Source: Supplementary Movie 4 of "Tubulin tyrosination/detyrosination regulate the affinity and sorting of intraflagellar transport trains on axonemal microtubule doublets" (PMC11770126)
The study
IFT trains are large protein assemblies that carry cargo in cilia, driven by kinesin-2 towards the tip (anterograde) and by dynein towards the base (retrograde). The authors ask whether tubulin tyrosination and detyrosination matter for IFT in the green alga Chlamydomonas reinhardtii.

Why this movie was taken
It belongs to the test of an ex vivo assay. Cells lie over microtubules made from pig brain tubulin on a coverslip, in buffer with ATP. A micropipette delivers a tiny detergent dose that strips the ciliary membrane, exposing the ciliary contents to the surroundings. Yellow: IFT46-mNeonGreen, an IFT-B protein marking trains, in cells without the VashL mutation. Cyan: TAMRA-labelled microtubules, whose plus end is made brighter. Single two-colour TIRF view at 22 °C, 40 ms per frame; printed clock 0 to 7.16 s; scale bar 2 µm. It is not stated when the detergent was given relative to this clip.

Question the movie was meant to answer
What do the labelled trains do near the microtubules, and how does any behaviour relate to microtubule polarity and time?

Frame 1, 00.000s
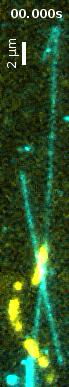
This assay asks whether IFT trains can leave their own axoneme and walk on a foreign track. In an intact Chlamydomonas cilium, the trains run between membrane and doublet microtubules: kinesin-2 carries them to the tip, where the plus ends lie, and dynein-2 returns them to the base. Detergent opens the membrane, so trains could meet pig brain microtubules lacking the doublet's geometry, with ATP available to any motors still attached. Polarity matters because kinesin-2 should move trains toward the plus end and dynein toward the minus end.

At clock zero, IFT46 is concentrated in several bright clusters, large enough to be whole trains or groups of them. One elongated cluster, about 3 µm long, overlaps the crossing of two microtubules; others form a curved row beside them that reaches an intensely TAMRA-labelled segment. That row probably traces a cilium whose axoneme is unlabelled, though displaced trains are possible. The intense segment seems to continue the longer microtubule and is probably its plus end, which would put the minus end at the far, dim end. That long stretch carries no obvious IFT46 yet. Overlap alone cannot show binding, motor activity or whether the membrane is already open; directed movement along the microtubule would be the test.

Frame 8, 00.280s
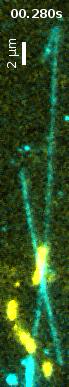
Some trains are still running on what is probably their own axoneme, and none has visibly moved out along the pig brain microtubules. In the curved row beside the crossing, a small IFT46 cluster travels about 0.7 µm toward its larger neighbour and joins it end to end, at roughly 3 µm/s. Farther along, another cluster moves the same way at about 2 µm/s, opening a gap behind it, while a fainter one appears to approach from the opposite side until their signals merge.

Because the large clusters barely shift, this is not the whole cilium sliding. Movement both ways along one curved path strengthens the cilium reading over displaced trains. The speeds resemble those known for Chlamydomonas IFT, so kinesin-2 and dynein-2 are probably active, though tip and base cannot be assigned. The merging could be trains passing or piling up.

The cluster at the crossing stays put, so it may be paused, tethered or simply lying above the microtubules. One small cluster dims in place, perhaps by leaving the TIRF field or dispersing.

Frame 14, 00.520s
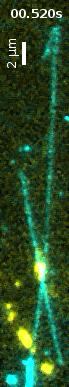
The IFT46 clusters are now losing material and breaking up, which probably means the ciliary membrane is opening and its contents are escaping. At the crossing, the 3 µm cluster shrinks to a core of about 1.5 µm with a fading upper end. Its off-microtubule end vanishes between 0.36 and 0.44 s, leaving a faint wisp that soon disappears. In the curved row, one large cluster dims into two small spots, while its neighbour loses the faint bridge that joined them.

A small isolated IFT46 spot keeps its brightness, so uniform bleaching or defocus cannot explain this. Parts of the cilium lifting out of the thin TIRF layer still could. If release has begun, some of the earlier movement may have been shifting contents rather than orderly IFT.

The surviving core lies over the crossing, perhaps held by motors, but nothing yet moves along the pig brain microtubules, so motor-driven binding remains unproven.

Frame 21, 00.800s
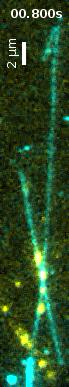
IFT46 material now appears to be binding the pig brain microtubules, mostly by capture; walking is not yet evident. By 0.60 s a spot appears on the longer microtubule, about 2.7 µm beyond the core at the crossing and on the side leading to its probable plus end. It arrives within one 40 ms frame, far too fast for a motor walking from the core, so it probably landed from the surrounding fluid. A second spot joins by 0.64 s, and their jittery rearrangement leaves a bright cluster that then barely moves. Meanwhile the core thins and extends onto the shorter microtubule, so IFT46 becomes a beaded string over about 4 µm.

The off-track clusters fade and fragment as this happens, strengthening the case for membrane opening and release. Alignment with the tracks favours attachment, perhaps through kinesin-2 or dynein-2, though a settling cilium could contribute. With no sustained run, polarity remains untested.

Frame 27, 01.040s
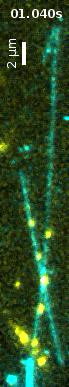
IFT46 material keeps spreading along the pig brain microtubules by capture and loss, and at the crossing two particles now move like walking trains. A spot that appeared there by 0.72 s heads toward the core at about 2.6 µm/s, while the lower part of the core advances to meet it at about 1.9 µm/s; they merge by 1.00 s. Both speeds are near those of Chlamydomonas IFT, 2.1 µm/s anterograde and 3.0 µm/s retrograde (PMC5662288). Because the two microtubules overlap here, this could mean opposing motors on one track or the same motor on two, and each path is only about 0.6 µm long.

On the shorter microtubule, beyond the crossing, a spot flickers loosely alongside from 0.84 s and is gone by 1.00 s. Another appears farther out at 0.92 s and holds on. Between 0.96 and 1.00 s, the large cluster nearer the crossing loses much of its signal within one frame, probably by detaching or splitting, while a spot brightens beside the longer microtubule, on its probable minus-end side. The timing hints at transfer, but independent landing fits as well.

The cluster toward the plus end stays anchored. Some off-track material brightens again, so its earlier fading was not simply irreversible loss; movement in depth probably contributes.

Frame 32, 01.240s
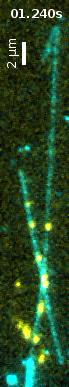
A particle captured from the fluid is now probably walking too. The IFT46 spot that landed beside the longer microtubule moves along it steadily, away from the crossing, covering about 0.7 µm in 0.2 s, or roughly 3 µm/s. Its steady direction is unlike the jitter of its neighbours, and the microtubule and the isolated off-track spot stay put, so drift cannot explain it. If the intense TAMRA segment is the plus end, this train is heading toward the minus end, as dynein-2 would carry it; kinesin-2 should go the other way. The run is still short. At the crossing, the two merged particles form one cluster that starts to lengthen along the track by 1.24 s.

On the shorter microtubule, a new IFT46 spot lands farther out by 1.08 s, stays in place and dims. Its neighbour makes no outward progress and edges slightly back. The cluster anchored toward the plus end hardly moves. Near the intense segment, several clusters shift together by 0.3–0.5 µm in the same direction as the runner, which could be motor pulling or movement of the cilium's remains.

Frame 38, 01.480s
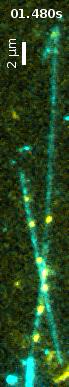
IFT46 particles now show sustained, directed movement, probably powered by motors still attached after release. The runner on the longer microtubule advances another 0.6 µm at about 2.6 µm/s, for a total of roughly 1.4 µm toward the probable minus end, so dynein-2 remains the likely driver. The outermost spot on the shorter microtubule moves about 0.4–0.5 µm outward at about 2 µm/s, while its neighbour only jitters back and forth.

At the crossing, the cluster resolves into two spots that draw apart over 0.24 s, from about 0.5 to 1.3 µm, at roughly 1.7–2.2 and 1.5 µm/s. Their paths continue those of the two particles that converged there before 1.0 s, so the trains have probably passed each other rather than fused and split. Passing would be easy if they are on different microtubules, and in that case their opposite headings need not mean opposing motors; this does not yet establish plus-end transport.

The nearby off-track clusters vanish by 1.40 s while bound spots persist, which suggests detachment or lifting of the cilium's remains. Fainter IFT46 appears at the longer microtubule's far end, too distant from the runner to have walked from there, so it probably landed from the fluid.

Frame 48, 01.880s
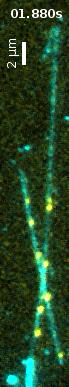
IFT46 particles now walk in both directions from the crossing, and the two microtubules account for the split. The runner on the longer microtubule keeps a steady 2.6 µm/s, adding 1 µm for about 2.3 µm in all. The two separating spots take different tracks: one follows the runner up the longer microtubule at about 1.9 µm/s, while the other turns onto the shorter microtubule's opposite arm at about 2 µm/s. Opposing motors are therefore unnecessary, though the shorter microtubule's polarity remains unknown.

On the longer microtubule, the spot nearest the probable plus end also edges about 0.4 µm toward the minus end. All clear motion there thus points the same way, favouring dynein-2, but the neighbouring cluster stays anchored. The outermost spot on the shorter microtubule goes no farther, so I overstated its earlier step as sustained transport.

New spots land near the shorter microtubule's far end and ahead of the runner. Off-track IFT46 is gone by 1.68 s; bound particles persist, suggesting attachment retains them at the surface.

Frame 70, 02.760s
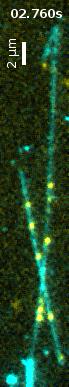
Minus-end-directed transport is now the clear pattern on the longer microtubule, with three IFT46 particles moving away from its probable plus end. The leading runner continues for about another 1.9 µm at 2.2 µm/s, slightly slower than before. Its follower covers 2.1 µm, speeding from roughly 1.7 to 3 µm/s. The particle nearest the plus end, whose earlier shift was only 0.4 µm, now moves 1.4 µm at about 1.6 µm/s and closes on its anchored neighbour. Dynein-2 is the best candidate for all three; their different speeds may reflect how many motors engage or how freely the cargo is held.

The leader also passes over the particle that had landed ahead of it, which stays fixed behind. A second dim spot appears in the leader's wake at 2.04 s, only jitters, and is lost by 2.76 s; it may be material shed from the train or a brief landing.

On the shorter microtubule, one particle walks 1.7 µm from the crossing at 2 µm/s, and the particle farthest out on the opposite arm moves 0.9 µm in the same direction, toward the crossing, at about 1.6 µm/s. The shared direction suggests one kind of motor; if that is dynein-2, the minus end lies ahead, but this microtubule's polarity is unmarked.

Diffuse IFT46 patches appear briefly off the tracks, so released material probably still drifts through the fluid, qualifying my note that it was gone. No sustained plus-end run is visible on the longer microtubule.

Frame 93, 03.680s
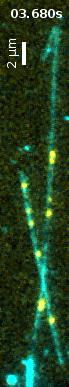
Dynein-2 probably keeps driving minus-end-directed transport on the longer microtubule, and other bound IFT46 particles show that attachment alone does not produce walking. The leading runner advances another 2.2 µm at about 2.4 µm/s and its follower 2.4 µm at 2.6 µm/s. A faint spot between them stays fixed, so its motors may be absent, inactive or stuck. At 3.40 s a bright particle lands within one frame about 1.4 µm ahead of the leader. It then edges about 0.35 µm toward the plus end while the leader advances, so the two close from both sides to roughly 0.6 µm. That step is too short to assign to kinesin-2.

Nearest the probable plus end, the third runner and its anchored neighbours fuse into one bright cluster by 2.92 s and stall. After 3.36 s the cluster shifts about 0.5 µm toward the minus end, perhaps because its motors have begun to win against the anchor.

On the shorter microtubule, the dim particle near the end of the arm beyond the crossing runs about 1 µm outward at 1.9 µm/s, reaches the microtubule's end and is lost at 3.16 s, probably by stepping off. It goes the same way as the earlier runner on this track. At the other end, a particle lands at 3.56 s. There is still no sustained plus-end run on the longer microtubule.

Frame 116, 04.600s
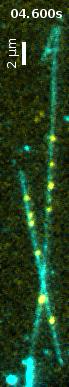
Dynein-2 probably still dominates on the longer microtubule, but one IFT46 particle moves the other way. The leader and the newly landed particle merge by 3.80 s and pause, then separate after 4.00 s. One continues toward the probable minus end at about 2.2 µm/s. The dimmer one goes toward the plus end by roughly 0.8 µm over 0.6 s, fading as it goes. The landed particle was already edging that way before the meeting, so the simplest reading is that the two trains passed each other, although the merging hides their identities. This is the first candidate for kinesin-2 transport, though diffusion along the track is possible.

The follower keeps up about 2.7 µm/s and passes through the fixed faint spot, which is dimmer afterwards but still in place, so it was not swept along whole. Behind it, a particle lands by 3.84 s, pauses, then walks minus-endward at about 2.2 µm/s.

The fused cluster gains another 0.4–0.5 µm, then stalls near the crossing, where the second microtubule may obstruct it. On the shorter microtubule, the outermost particle runs 1 µm inward at 2 µm/s, then stops. Its direction matches the earlier runs on this track, but without marked polarity the motor cannot be named.

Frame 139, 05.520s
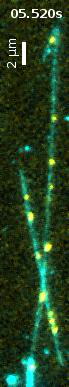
Dynein-2 probably keeps three IFT46 particles walking toward the longer microtubule's minus end, while a newly captured particle gives the best evidence yet for plus-end transport. The leader, follower and last walker cover about 1.8, 2.1 and 2 µm, at 1.9 to 2.3 µm/s. The dim particle that had been moving plus-endward fades out by 4.80 s, while the follower is still more than 1 µm away, so it detached, left the TIRF layer or bleached rather than joining that train.

At 4.64 s a bright particle lands between the last walker and the crossing, then moves steadily toward the probable plus end, about 1 µm at 1.1 µm/s. Its steadiness makes diffusion unlikely and suits kinesin-2, though it is slower than anterograde IFT at about 2.1 µm/s (PMC5662288) or purified Chlamydomonas kinesin-2 at 1.6 µm/s (PMC7652414). Drag or opposing dynein could explain that.

The last walker passes over the fixed faint spot by about 5.1 s and the spot again remains. Capture continues: IFT46 lands at the longer microtubule's far end by 5.24 s and over the plus-end segment by 5.40 s. On the shorter microtubule, new particles gather on one arm and two neighbours fuse on the other, without sustained runs. The cluster at the crossing remains stalled.

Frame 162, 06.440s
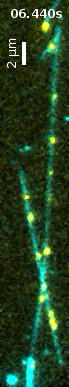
Dynein-2 probably keeps the leader and follower walking at about 2 µm/s, each gaining about 1.9 µm toward the longer microtubule's minus end. The last walker slows from roughly 2.3 to 0.8 µm/s after 5.84 s, perhaps through weaker motor engagement or added drag.

The plus-end candidate moves only another 0.35 µm, then stops by 5.9 s where the two microtubules converge beside a bound neighbour. Its run totals about 1.3 µm over 1.2 s, steady enough to favour kinesin-2 over diffusion, but it is one run and the motor is not labelled. The stalled cluster beyond the crossing splits: one part moves almost 1 µm toward the crossing while the other stays, so the jam can release some material, although which track carries it is unclear.

Near the minus end, a large IFT46 particle sweeps in off-track at about 10 µm/s, too fast for IFT motors, then slows sharply beside the tip. Flow or diffusion probably brought it, and capture may be starting. The small spot at the tip moves about 0.6 µm between 5.7 and 6.3 s toward a TAMRA-bright point on a short side branch. That point stays put while the branch swings, so flexing alone is a poor explanation. Slow transport or diffusion along the branch would fit, but its polarity is unmarked.

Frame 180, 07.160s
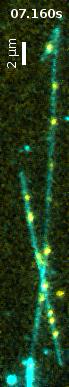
Dynein-2 probably still carries IFT46 particles toward the longer microtubule's minus end, but no longer in step. The follower covers about 1.7 µm, reaching roughly 2.4 µm/s, while the leader slows to 1.4 µm/s and their gap narrows from 3.9 to 3.2 µm. The last walker creeps at about 0.9 µm/s, so differences in motor number or engagement are more likely than a general loss of ATP.

The plus-end candidate stays put. On the shorter microtubule, the fused group resolves into three particles; only the outermost moves, about 0.7 µm outward, in the direction of the earlier fast runs on that track, with its motor still unassignable.

The large particle near the tip drifts off and fades, so my suggestion of capture was wrong; it may have ridden a loose microtubule fragment. Other IFT46 material appears briefly beside the crossing without binding.

Across the clip, capture from the fluid supplies particles throughout. Directed walking starts between about 0.7 and 1 s and, on the longer microtubule, is overwhelmingly minus-endward provided the intense segment marks the plus end. Against it stand one steady but slow plus-endward run of 1.3 µm and a fading particle that took the same direction, so kinesin-2 transport is plausible but rare and unproven here.

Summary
In the cilium, kinesin-2 carries IFT trains to microtubule plus ends and dynein-2 returns them. Here detergent lets IFT46-marked material leave a cilium and meet pig brain microtubules, with ATP for any motors still attached. At 0–0.3 s, clusters lie at a microtubule crossing and along a curved row, probably the cilium, where two move at IFT-like speeds. From about 0.36 s these clusters fragment, probably as the membrane opens. From 0.6 s IFT46 spots land on the microtubules, some too suddenly to have walked there. From about 0.7 s two particles at the crossing move toward each other at about 2–2.6 µm/s, and by 1.48 s they have apparently passed. The leading particle, landed at 1.0 s, travels about 13 µm along the longer microtubule, away from its intensely TAMRA-labelled end, at about 2.2 µm/s on average. Two others join it by 2.76 s and another later, while some particles remain fixed, jitter or stall near the crossing. Landing continues to at least 5.4 s, and walking to 7.16 s, at increasingly different speeds. Dynein-2 probably drives these runs.

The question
The movie answers this largely for one microtubule. Trains, or pieces of them, bind and walk (0.80, 1.88, 4.60 and 7.16 s). On the longer microtubule, every sustained run at 2–3 µm/s goes toward the minus end, taking the intense segment as the plus end. In another clip of the study, particles carrying a labelled dynein-2 subunit also move away from the intense end. Plus-endward movement is rarer and slower: one particle landing at 4.64 s goes 1.3 µm at about 1.1 µm/s, too steadily for simple diffusion, and a dimming one goes about 0.8 µm at 4.0–4.8 s. The shorter microtubule's polarity is unmarked, but its clear fast runs of 0.7 µm or more share one direction, as a single motor type would produce. Timing is clear within the clip: release, capture at 0.6 s, walking between 0.7 and 1 s. Delay after detergent is unknown, and one cell cannot establish a general bias.

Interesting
First, plus-end transport is scarce, although trains in both states might have been released. In intact cilia, kinesin-2 leaves trains at the tip, so retrograde trains lack it, while anterograde trains carry dynein-2 as inactive cargo (PMC5662288). A release biased toward retrograde trains would therefore give this result. Another clip of the study, described as showing a retrograde train leaving the stripped axoneme while an anterograde one stays on, fits that; kinesin-2 detaching or losing to dynein-2 is the alternative. The bias here is fairly certain, its cause is not. Labelling both motors and releasing trains from conditional kinesin-2 and dynein-2 mutants would test this.

Second, particles walk at 2–3 µm/s without a doublet, membrane or algal tubulin, so these seem unnecessary for fast movement. Yet many bound particles do not walk, perhaps lacking active motors. I am confident of the speeds but unsure of the explanation. Dynein-2 and IFT46 intensity could be compared in moving and fixed particles, on tyrosinated and detyrosinated microtubules.

Third, particles can meet and go on. Two at the crossing (1.0–1.3 s), probably on different microtubules, and two on the longer microtubule (3.8–4.1 s) merge and separate, the latter with a pause. A fixed spot is passed by three walkers and stays, dimmer after the second. This looks more like passing, perhaps on different protofilaments, than fusion, but some exchange of material is possible. Mixing trains with differently labelled IFT46 would distinguish these.

